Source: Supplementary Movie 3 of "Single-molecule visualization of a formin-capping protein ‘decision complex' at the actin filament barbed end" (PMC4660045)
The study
The authors use multi-wavelength single-molecule TIRF microscopy with purified proteins, no cells, to examine how the formin mDia1, which elongates actin filaments at their barbed ends, and capping protein (CP), which arrests barbed-end growth, affect each other.

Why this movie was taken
It is one example filament followed with both proteins labelled. Actin (10% labelled with AF488; called blue by the authors, looks blue-green in the frames) is mixed with profilin, 549-dye-labelled mDia1 (yellow) and 649-dye-labelled CP (red). For this kind of experiment the paper gives 0.5–1 µM actin, 1.5–3 µM profilin, about 50 pM mDia1 and 3–12 nM CP. Yellow and red images are slightly offset in the paper's merged figures, so spots at one place may appear side by side. The arrowhead is drawn by the authors to mark the followed barbed end; its colour is annotation, not signal. Single merged panel, 13 × 41 µm (about 0.12 µm per pixel); frames 5 s apart, about 12.5 min if all are shown; no printed clock.

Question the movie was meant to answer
Which labelled proteins are at the marked filament end over time, and how does the filament's length change?

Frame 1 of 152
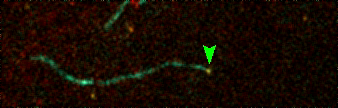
A single actin filament is being assembled from purified parts, with mDia1 sitting on its barbed end, the fast-growing end. Formin mDia1 is a dimer whose FH2 domains encircle that end and step forward as subunits add, while its FH1 arms bind profilin-actin and deliver it, which in other work speeds elongation several-fold. Capping protein (CP) is a heterodimer that binds the same end and blocks subunit addition, typically for many minutes. The two have classically been treated as mutually exclusive, so the experiment asks whether CP must wait for mDia1 to leave or can join it on the end, and what each arrangement does to growth.

At the start, the followed filament is already roughly 23 µm long along its contour, and a compact mDia1 signal lies exactly at its marked tip. No distinct CP signal stands out there, so the end is probably formin-bound and uncapped, and should be elongating, though one frame cannot show growth. The other mDia1 spots, away from this filament, are probably molecules stuck to the glass. CP signal does appear beside another filament at the field's edge, but whether it caps an end there is unclear.

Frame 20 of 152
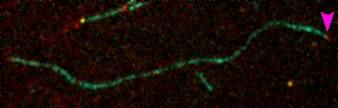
MDia1 drove very fast elongation at the marked end, then growth stopped abruptly, with mDia1 still attached, as CP arrived at the same end. The filament lengthened from about 23 to 41 µm in the first 70 s, close to 0.26 µm/s, or roughly 100 subunits per second at 2.7 nm each. That is far above what a bare barbed end manages at about 1 µM actin, and the mDia1 signal travelled outward with the tip, so it was stepping processively while its FH1 arms delivered profilin-actin. This confirms the earlier inference that the end was free to grow.

From frame 14–15 the contour length no longer changes, though the filament still bends. CP signal rises just beyond the mDia1 at that same moment and is clear by frame 19, while it was not distinct during growth. CP has probably bound the formin-occupied end without immediately displacing mDia1, blocking subunit addition. The CP signal is weak in single frames, but its arrival together with the arrest makes the case; a tip snagged on the glass remains possible.

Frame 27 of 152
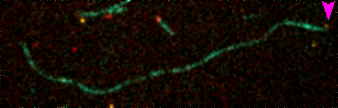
The marked barbed end stays arrested, most likely as a ternary complex of mDia1 and CP on the same filament end. The contour remains close to 41 µm over these 35 s, whereas mDia1 at its earlier pace would have added nearly 10 µm. The mDia1 signal stays at the tip, and CP signal recurs just beyond it, clearest about 5 s into the interval and faint or lost in some frames, which probably reflects poor signal rather than repeated unbinding.

The tip swings sideways by more than 1 µm, carrying the mDia1 signal with it, which weakens the earlier idea that a tip snagged on the glass stopped growth. CP probably contacts exposed subunits while the FH2 dimer keeps a partial hold, so FH1-delivered profilin-actin cannot add.

A mobile filament about 2.5 µm long carries CP at one end, with no distinct mDia1, and does not lengthen noticeably either, consistent with ordinary capping.

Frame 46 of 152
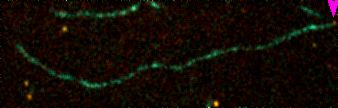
The marked end stays arrested, and the mDia1–CP complex inferred earlier has now probably held for about 2.5 minutes. The filament's contour is still about 41 µm after another 95 s, although mDia1 at its earlier pace would have added roughly 25 µm. mDia1 remains at the tip as the filament swings and straightens, so it has neither fallen off nor resumed processive elongation. CP signal lies just beyond it in most frames, clearest around 25–35 s and again about 85 s into the interval, and it follows the tip as it swings. It is hard to see at the end, where the offset CP image would fall near the field edge, so its loss cannot be concluded.

This persistence makes a brief collision between CP and mDia1 unlikely. The FH2 dimer is probably held in a non-advancing state by CP. If CP leaves first, fast growth should resume; if mDia1 leaves first, the end should remain capped. Neither has happened yet.

Short, mobile CP-tipped filaments also show no clear lengthening while in view.

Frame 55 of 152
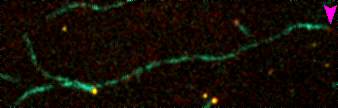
A second mDia1-bound filament grows fast into the field while the marked end stays arrested, which shows that the solution still supports formin-driven elongation. The newcomer's mDia1 stays on its leading tip as it travels about 9 µm from frame 49 to 55, roughly 0.3 µm/s with some sideways swinging, matching the marked end's earlier pace. No distinct CP accompanies it. Some of the motion could be filament sliding, but the actin trailing behind the tip fits processive growth. Depleted profilin-actin therefore cannot explain the marked filament's constant contour of about 41 µm; the block is local to its end.

mDia1 is still visible at that end with CP just beyond it in several frames, including the current one, so the complex has held. A stubby filament at the field's lower edge, which had shown only mDia1 on its end, gains CP signal there about 5 s into the interval and keeps it. It does not advance either, so it is probably another mDia1–CP complex.

CP seen briefly beside the marked filament's pointed end probably belongs to a passing short capped filament.

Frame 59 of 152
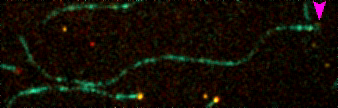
CP and mDia1 still share the marked barbed end. mDia1 is visible at the tip with CP just beyond it, most clearly about 5 and 15 s into this interval. The stubby filament near the lower edge also shows its CP slightly displaced from mDia1, so the separation is probably channel offset. In the latest frame both signals fade along with the actin at the very tip, which more likely reflects the tip moving or lifting from the illuminated layer than dissociation.

The marked tip draws back about 1.4 µm only because the filament bends more; its contour remains near 41–42 µm, so this is not depolymerization. Meanwhile the uncapped mDia1 end advances another 5.6 µm in 20 s, about 0.28 µm/s, with actin trailing behind. The same formin is therefore still elongating under the same conditions, and CP is probably what holds the marked mDia1 in its non-advancing state.

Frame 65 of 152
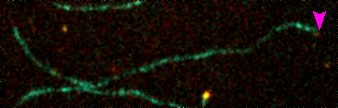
The marked barbed end still holds mDia1 and CP together. The fading at frame 59 was only apparent loss: mDia1 returns at the tip within 5 s, and CP appears just beyond it in several later frames, including the current one. The contour remains about 41 µm, so the arrest has now lasted roughly 4 minutes. The end neither resumes formin-paced growth nor loses mDia1, which suggests that each protein leaves this complex slowly.

The CP-free mDia1 end keeps elongating, advancing about 4.5 µm in 20 s (roughly 0.2 µm/s) before it passes out of the field. Profilin-actin supply was therefore still adequate while the marked end stood still.

A separate CP spot lies near the marked filament for about 15–20 s, some 3 µm behind its tip, then vanishes; it is probably a molecule on the glass that detached or bleached. The double-labelled stubby end merely swings over a stationary mDia1 spot, so its signal there is overlap rather than new recruitment.

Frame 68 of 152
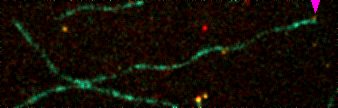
The marked barbed end remains arrested with mDia1 aboard, and CP probably still shares it, now for over 4 minutes. mDia1 follows the tip as it swings by more than 1 µm, and CP lies just beyond it at 5 and 10 s, so both signals move with the filament and are not stuck to the glass. In the current frame mDia1 is clear but CP is not distinct. One frame cannot show that CP has left, and the contour, still near 41 µm, shows no burst of growth; formin-paced elongation would have added about 4 µm in these 15 s.

The stubby filament swings clear of the stationary mDia1 spot and carries both proteins away with it, which supports a second mDia1–CP end. A short filament with CP at its tip also passes through.

A bright CP spot away from any visible actin is probably on the glass, and an mDia1 spot beside the marked filament's shaft is too brief to interpret.

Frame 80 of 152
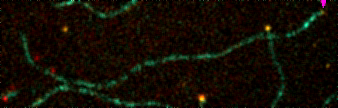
MDia1 and CP together keep the marked barbed end arrested, now for over 5 minutes, while another mDia1-bound filament grows right up to it. The marked filament's contour stays at 41–42 µm, whereas formin-paced growth would have added about 16 µm in this minute. mDia1 remains at its swinging tip in nearly every frame, no weaker than through the rest of the arrest. CP recurs just beyond it, most clearly about 25 s and 45–50 s into the interval, so the shared end is seen directly as well as inferred from the lack of growth.

The new filament enters from the lower edge by frame 74, with bright mDia1 on its leading end and no distinct CP. That end advances about 8 µm in 30 s, roughly 0.26 µm/s, with actin trailing behind, and by frame 80 it has crossed the marked shaft. Profilin-actin is therefore still plentiful, which again makes the arrest local to the marked end.

The stubby filament keeps both proteins and does not advance, and a short CP-tipped filament also fails to lengthen visibly. A CP spot near the marked filament's pointed-end region stays put as the filament moves away, so it is probably on the glass.

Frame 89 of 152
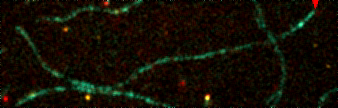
MDia1 leaves the marked barbed end by sliding back along its own filament, and CP apparently stays behind as the cap. mDia1 is still at the tip in frame 82; 5 s later the tip has none, and mDia1 lies about 1 µm back on the shaft. In the next frames it sits roughly 2, 3.6, 2.5 and 4.4 µm behind the tip, moving with the swinging filament, and from frame 88 it is no longer seen. These back-and-forth steps fit diffusion of an FH2 dimer that still encircles the filament, as other work reports when CP displaces mDia1 (PMC9816646). Bleaching cannot explain the loss from the tip, because a fluorescent mDia1 appears on the shaft at once, although bleaching or detachment could explain its later disappearance.

CP signal appears beyond the tip in several of these frames, including the current one. The contour stays near 41 µm, so the end passed from the shared state to ordinary capping, one of the two outcomes anticipated earlier.

The crossing mDia1 end advances about 2.9 µm in 10 s and leaves the field, while the double-labelled stubby filament stays short.

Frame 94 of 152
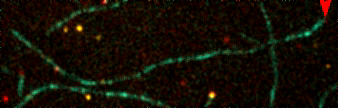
CP now holds the marked barbed end alone, and the end stays arrested. mDia1 does not reappear at the tip in any frame of these 25 s, nor on the shaft close behind it, so its departure looks lasting. CP signal lies just beyond the tip in most of these frames, clearest about 5 s into the interval, on the side where it lay before, which supports CP having outlasted mDia1. The contour is still about 41–42 µm, whereas active mDia1 would have added about 7 µm. A bare end would have added under 1 µm, so length alone does not yet prove capping.

The double-labelled stubby end keeps both proteins and stays short, so that mDia1–CP pair has not separated. A mobile filament about 2.5 µm long also drifts in with CP at one end. A bright mDia1 that lands away from visible actin and then stays put is probably on the glass.

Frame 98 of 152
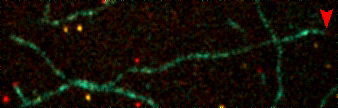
CP probably now caps the marked barbed end alone, and the evidence that it outlasted mDia1 is somewhat stronger. mDia1 does not return over these 20 s, even though the tip swings by more than 1 µm within the field. Weak CP signal lies just beyond the tip in most frames and moves with it, although it is not distinct in the current frame. The contour remains about 41-42 µm, so formin-paced elongation (about 5 µm in this time) has not resumed, but a slowly growing bare end is still not excluded by length alone. The dim mDia1 nearest the tip stays in place while the tip moves, so it is probably on the glass and has not rebound.

The marked filament's pointed-end portion comes to lie along a neighbouring filament, which makes the contour less certain there without indicating a join. The double-labelled stubby filament still carries both proteins as it drifts toward the field's edge, and short CP-tipped filaments do not visibly lengthen.

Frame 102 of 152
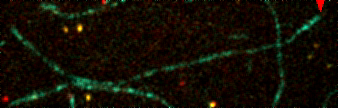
The marked barbed end remains arrested without mDia1, most likely because CP still caps it. mDia1 does not return over these 20 s. The tip swings about 1.7 µm while the dim mDia1 molecules nearby stay put, including one that appeared early in the interval, so they are probably on the glass. The filament straightens, making its contour easier to follow, and it is still 41–42 µm. A bare end should have added about 1.5–3 µm in the 95 s since mDia1 left the tip, so the lack of growth now favours capping, though the lower figure is close to the measurement error. CP signal beyond the tip is barely above background and not distinct now, so in this interval its presence rests mainly on the arrest.

Near the lower edge, mDia1 and CP stay paired and wander together by about 0.5 µm. This is probably the stubby filament's end, with its actin outside the field. A short CP-tipped filament, about 2.5 µm long, slides under its neighbours without obvious lengthening.

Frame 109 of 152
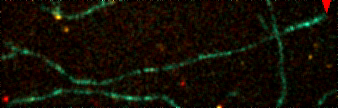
CP most likely still caps the marked barbed end, and the case for capping over a bare end is now firmer. mDia1 does not return to the tip over these 35 s, and the contour, traced from end to end, is still 41–42 µm. It is now 130 s since mDia1 left the tip. In other work, a bare end at 0.5–1 µM actin would add about 2–4 µm in that time, which exceeds the measurement error. CP signal also recurs just beyond the swinging tip in several frames, clearest about 15–20 s and 30 s into the interval, although it is faint in the current one, so CP is supported both by its signal and by the arrest.

The marked filament peels away from the neighbour it lay along, confirming that they had only overlapped. mDia1 lands near its pointed-end portion by frame 104, stays put while the filament sways, and is gone at 109, so it was probably on the glass. Two other stationary mDia1 spots also vanish, one after dimming, by bleaching or detachment.

The mDia1–CP pair persists at the lower edge.

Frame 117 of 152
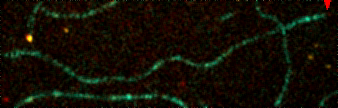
A second growing mDia1 end appears to be stalling as CP joins it, while the marked end stays arrested without mDia1, most likely capped. The newcomer filament, with bright mDia1 on its tip, pushes into the field near the marked filament's pointed-end region. Its tip travels about 6 µm from frame 110 to 114, some of it sideways swinging, with more actin showing behind it. It then moves only about 0.7 µm by 116 and not at all by 117, when formin-paced growth would have added about 4 µm. CP signal appears at the edge of the mDia1 spot by 116 and persists. This probably repeats what stopped the marked end, but 15 s is short, and sticking to the glass remains possible.

The marked filament measures about 41–42 µm, 170 s after mDia1 left its tip, although overlap with a neighbour obscures its pointed end. A bare end should have added roughly 2.5–5 µm, so capping is favoured further. The earlier mDia1–CP pair is last clear at frame 111; its fate is unknown.

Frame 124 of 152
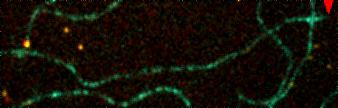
CP probably now holds the second mDia1-bearing end in the same arrested state that stopped the marked end. Over 35 s that end moves only about 0.7 µm, nearly all by frame 121, whereas mDia1 at its earlier pace would have added 9 µm or more. mDia1 stays bright with CP signal along its edge, so CP has apparently joined without displacing it. Because the end then sits still, sticking to the glass is not excluded.

The marked end, about 205 s after mDia1 left its tip, is most likely still capped. The visible contour stays near 42 µm, where a bare end should have added roughly 3–6 µm, although the pointed end now reaches the field edge. The tip keeps swinging, mDia1 does not return, and CP signal beyond the tip is weak but recurs in several frames.

A filament crosses near the marked tip at almost 1 µm/s with no distinct mDia1 leading it, so it is mainly sliding in. Other mDia1 molecules land briefly on or near filaments without evident growth.

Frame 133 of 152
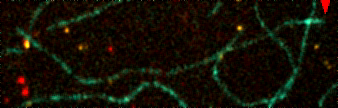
CP most likely still caps the marked barbed end, and the arrest is now well beyond what a bare end should show. The marked filament's pointed end swings clear of a separate actin piece at the field edge, so the contour can be traced again from end to end: about 41 µm. It is 250 s since mDia1 left the tip, when a bare end should have added roughly 4–8 µm. mDia1 does not return, and CP at the tip is too faint to decide in this interval.

The second mDia1–CP end also keeps both signals and has stayed put for about 80 s. Its shaft sways while the end does not, so it may be held to the glass. In other work anchored formins keep elongating and buckle their filaments; no such buckle appears in the visible part, so CP remains the likelier block.

Near the marked filament's shaft, mDia1 appears by frame 125 and a curling filament's end reaches it by frame 130, mainly by sliding or swinging. Whether mDia1 bound that end is unclear.

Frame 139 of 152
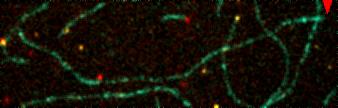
CP still most likely caps the marked barbed end: the contour remains about 41 µm 280 s after mDia1 left its tip, when a bare end should have added roughly 4–9 µm. CP signal shows just beyond the tip about 15 s into the interval but is not distinct in most other frames, and mDia1 is absent, so the arrest carries most of the argument.

The second mDia1–CP end now moves freely, first about 0.9 µm one way, then several micrometres back past its start, and it carries both signals. This corrects the earlier suggestion that it was held to the glass and strengthens the case that both proteins share one filament end. The reversal indicates mainly swinging or sliding, though with its shaft leaving the field, slow growth is not excluded.

mDia1 also shifts with the curling filament's end, so it is probably bound there. It then stays put from frame 136 without distinct CP; unseen CP or surface contact could explain this.

A short CP-tipped filament drifts in. CP that lands beside the marked shaft is probably on the glass, since CP binds ends.

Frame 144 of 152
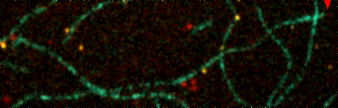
CP still caps the marked barbed end, with its signal now recurring just beyond the tip as well as the arrest to support it. The contour remains about 41–42 µm, 305 s after mDia1 left the tip, when a bare end should have added roughly 5–10 µm. The tip only shifts around the filament it crosses, and CP is weak but follows it in several frames. mDia1 is not distinct there. A dim mDia1 beside the shaft holds still while the shaft sways, so it is probably on the glass.

The short CP-tipped filament shows ordinary capping most clearly: it turns nearly end for end in 25 s, CP stays on the same end throughout, and its length holds near 2.5–3 µm. Another short filament with CP drifts against the marked filament's pointed end, so CP signal there is probably not binding to that end.

The second mDia1–CP end swings less than 1 µm at the field edge and still shows CP along the edge of its mDia1. Actin now continues beyond the mDia1 assigned to the curling filament's end, probably an overlapping filament, which makes that assignment less certain.

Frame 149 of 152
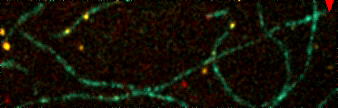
CP still caps the marked barbed end. The contour measures about 41–43 µm where it can be followed along an overlapping neighbour, 330 s after mDia1 left the tip, when a bare end should have added roughly 5–10 µm. Weak CP signal lies just beyond the tip in several frames, including the current one; mDia1 is not distinct there. At the pointed end, the short CP-bearing filament separates from the marked one, taking its CP along and confirming mere contact.

mDia1 on the curling filament does sit at its end: the actin beyond it was an overlap, so the doubt at frame 144 is resolved. That end swings up to about 1 µm per frame and carries mDia1 with it, so it is not pinned to the glass. The distance back to its crossing with the marked shaft stays near 5 µm, where formin-paced growth would have added 6–7 µm. mDia1 is probably stalled, perhaps by unseen CP, though backward sliding could mask growth. A dimmer mDia1 moves with its shaft, possibly side-bound.

CP stays on the same end of the tumbling short filament, which remains about 2.5 µm long. The CP beside the marked shaft keeps its place as the shaft moves away, consistent with glass binding.

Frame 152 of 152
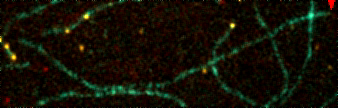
CP still caps the marked barbed end as the movie closes. The contour is about 41–42 µm, 345 s after mDia1 left the tip, when a bare end should have added roughly 5–11 µm. Weak CP signal stays just beyond the tip, while mDia1 is not distinct there, so CP's presence rests on both its signal and the arrest. Overall, this end went from fast mDia1 growth to about 5.5 minutes of arrest with mDia1 and CP aboard, then nearly 6 minutes with CP alone.

The curling filament's mDia1 holds its position for 15 s while the shaft bows and straightens, so surface contact is possible again, despite the earlier note that it was not pinned.

Near the marked filament's pointed end, mDia1 on a mobile actin end moves about 1.5 µm, then 1 µm, past another, nearly stationary mDia1. CP is not distinct on it, and swinging or sliding cannot be separated from renewed growth. Several mDia1 spots now crowd the field edge there, so the second mDia1–CP end can no longer be told apart after frame 150. CP beside the marked shaft vanishes by frame 150, through detachment or bleaching.

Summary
MDia1 and CP both act on the actin barbed end, with opposite effects. mDia1's FH2 dimer tracks the end while its FH1 arms supply profilin-actin; CP blocks subunit addition. The marked filament began with mDia1 at its tip and grew from about 23 to 41 µm in 70 s (frames 1 to 14–15), roughly 100 subunits per second. Growth then stopped abruptly as CP signal appeared beside mDia1, and both stayed on the end for about 5.6 minutes. At about 6.8 min (between frames 82 and 83) mDia1 left the tip by sliding back along the filament: it lay 1 to 4.4 µm behind the tip, moving back and forth, until frame 87 and was then lost from view. CP stayed, and the length held near 41–42 µm until the movie ended at about 12.6 min. Other mDia1 ends without distinct CP advanced at about 0.2–0.3 µm/s during the arrest, around frames 49–65 and 74–82, so actin supply was not limiting and the block was local to the marked end.

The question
The movie answers this well for mDia1 and length, and adequately for CP. mDia1 alone is on the growing end (frames 1 to 14); mDia1 and CP are together on an arrested end (frames 15–82), with CP weak in single frames but recurring just beyond mDia1 throughout; and CP is there without mDia1 from frame 83, again arrested. In this last phase CP is faint: it recurs beyond the tip around frames 90–94, 103–109, 118–124 and 140–152, and is not distinguishable around 110–117 and 125–133, where it rests on the arrest. A bare end should have added roughly 5–11 µm by the close. Bleaching cannot account for mDia1 leaving the tip, since it was seen on the shaft. The arrowhead's colour was not used as evidence.

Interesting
First, mDia1 left by sliding onto the filament's side, so CP probably loosened its grip on the end without opening the FH2 ring. In other work mDia1 leaves CP-bound ends about 78-fold faster than free ones (PMC4660058), and mDia1 displaced by CP diffuses along filaments (PMC9816646). The shared state lasted 5.6 min here, longer than the roughly 2 min mean those rates imply. Confidence is high for the sliding and low for the lifetime, which is one event. Image faster and score many ends for step sizes, shaft dwell times and returns to the end.

Second, joint occupancy may be common. The stubby filament's mDia1 end gained CP at frame 47 and did not advance while in view, and another mDia1 end stalled around frames 114–117 as CP appeared, with both signals later moving together (frame 139). Confidence is moderate, because sliding obscures growth. Anchor the filaments sparsely and score many ends for CP arrival, growth rate and which protein leaves first.

Third, mDia1 on the curling filament's end stopped advancing without distinct CP (frames 136–152). Unlabelled or bleached CP, surface contact or an intrinsic formin pause could explain this. Confidence is low. Omit CP, or vary its labelled fraction and the surface passivation, and measure how often mDia1 ends pause.

